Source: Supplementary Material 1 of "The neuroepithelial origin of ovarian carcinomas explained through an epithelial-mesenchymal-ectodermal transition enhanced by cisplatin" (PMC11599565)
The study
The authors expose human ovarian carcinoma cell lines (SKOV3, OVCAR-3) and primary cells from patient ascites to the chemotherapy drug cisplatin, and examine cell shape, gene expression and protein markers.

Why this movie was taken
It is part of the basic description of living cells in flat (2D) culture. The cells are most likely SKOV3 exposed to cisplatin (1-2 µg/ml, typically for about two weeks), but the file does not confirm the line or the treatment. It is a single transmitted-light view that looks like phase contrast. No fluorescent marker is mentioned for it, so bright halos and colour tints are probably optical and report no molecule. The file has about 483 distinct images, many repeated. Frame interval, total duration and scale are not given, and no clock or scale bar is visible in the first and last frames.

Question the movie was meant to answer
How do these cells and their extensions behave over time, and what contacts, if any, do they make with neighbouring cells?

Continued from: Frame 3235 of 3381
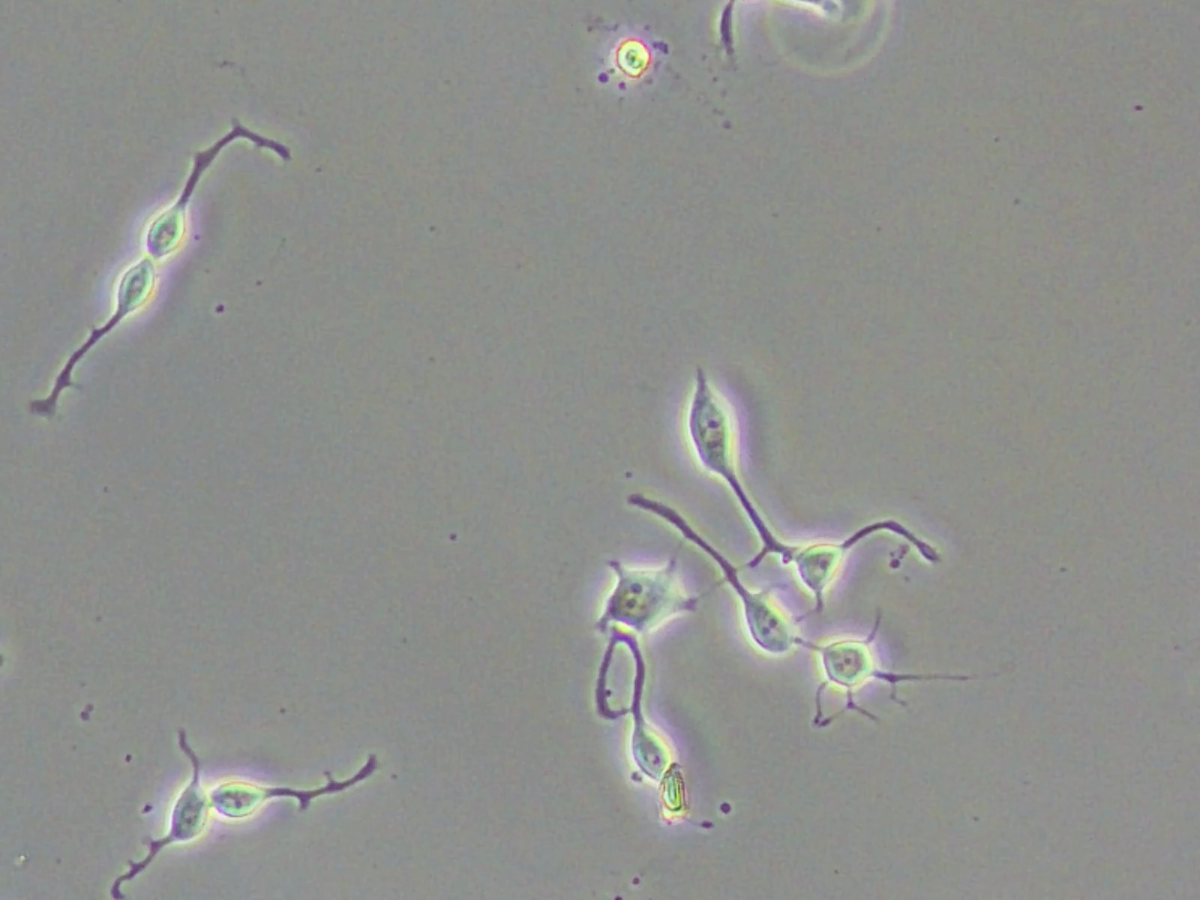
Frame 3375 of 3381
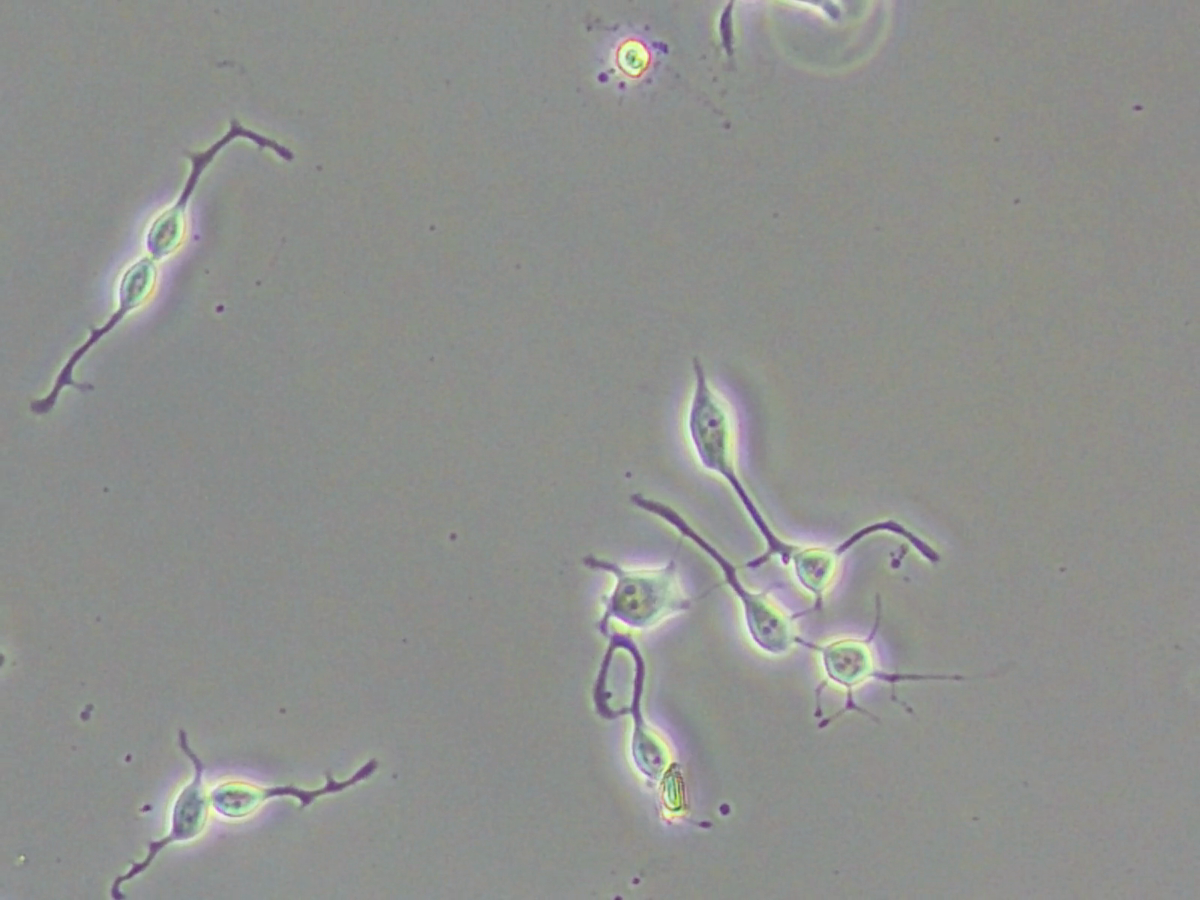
The large many-armed cell turns a corner facing open space into a true process. It begins as a stub, lengthens mostly in the middle of the interval, and ends with a slightly swollen tip. Actin assembly probably pushes the tip out, fed by cytoplasm from the broad body. It meets no neighbour, so protrusion again does not depend on a target.

Smaller outgrowths occur independently: the spiky cell lengthens its upward spike, the bipolar cell extends its free tip, and the older pair's lower cell lengthens the side spike it already had near its foot. The three-armed cell's body becomes more compact while its arms hold.

The central cell's new flank branch stays in place, still too faint to say whether it reaches the three-armed cell, and the bipolar cell's foot still lies so close to the central process that I cannot tell separation from a very fine link. The faint thread to the large cell, the loop and both sister pairs persist, so the cluster ends as it has mostly behaved: stable bodies, restless processes and contacts of unequal lifetime, with junctions and signalling untested.

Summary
The carcinoma cells keep their bodies almost fixed while remodelling long, thin processes, probably by actin protrusion along microtubule-supported shafts. No interval is known, so times are frame numbers. The solitary three-armed cell spreads slightly by frame 71, rounds by 106, and by 218 shows a compact dark mass, probably condensed chromosomes. It divides shortly before 260. Both daughters bleb; one recovers at once and extends an arm by 386, the other recovers more slowly and extends its own by 561. Both survive to the end, still side by side, and one becomes tripolar by 2437. In the cluster, neighbours keep most contacts, but these vary in thickness: two thin links between the large many-armed cell and the central cell fade and darken repeatedly, and the bend in the central cell's process does not follow them, so tension is not shown. The three-armed cell drops a thread to the spiky cell between 1793 and 2150. The spiky cell's long process loses its outer third or more from about 2150. The central cell grows a new flank branch by 3235 and the large cell a new process into open space by 3375. The small round cell beside debris never spreads, so its viability is unknown.

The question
The movie answers partly. It clearly shows that the extensions are active: they grow, stall, fork and retract while the bodies stay in place (frames 1, 1212, 2150, 3375). The cells touch neighbours in three ways: process to body, process to process, and body to body between sisters. The division at 260 shows how sister contact can be inherited, and it lasts to the end. Contacts between cluster cells range from persistent, though fluctuating, to lost. Many processes meet nothing, so targeting is not shown. Phase contrast cannot show junctions, membrane continuity or signalling, and without an untreated control or confirmed treatment, cisplatin's role is untested.

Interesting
First, the daughters together rebuild their mother's three-armed layout: by 561 two arms lie on her long arms and end close to her tips, and the late third process rises where her short arm lay (2437, 3375). Reoccupation of the mother's footprint along retraction fibres is known in other cultured cells (PMC7614879). I am confident of the match, less of the cause, and the return of the third arm so long after division is the surprising part. Imaging membrane and integrin through more divisions, or laser-cutting the fibres, would test it.

Second, a swelling with a side spike slides outward from one daughter's body to mid-arm (about 1590–1675) and then stops, perhaps a travelling actin wave like those in neurons. The movement is clear, but it happens once, a later spike farther out does not move, and cytoplasmic flow could look alike, so confidence in the cause is low. LifeAct imaging and kymographs, with Arp2/3 inhibition, would help.

Third, the cell below the large cell appears to carry a recurved process from the start and to close it into a loop with its own shaft by 1583, which lasts to the end (3375), suggesting that self-contact is tolerated or even stable. Confidence is moderate, since ownership of the hanging arm is uncertain. Mosaic membrane labels would settle ownership, and cadherin staining could reveal a self-junction.

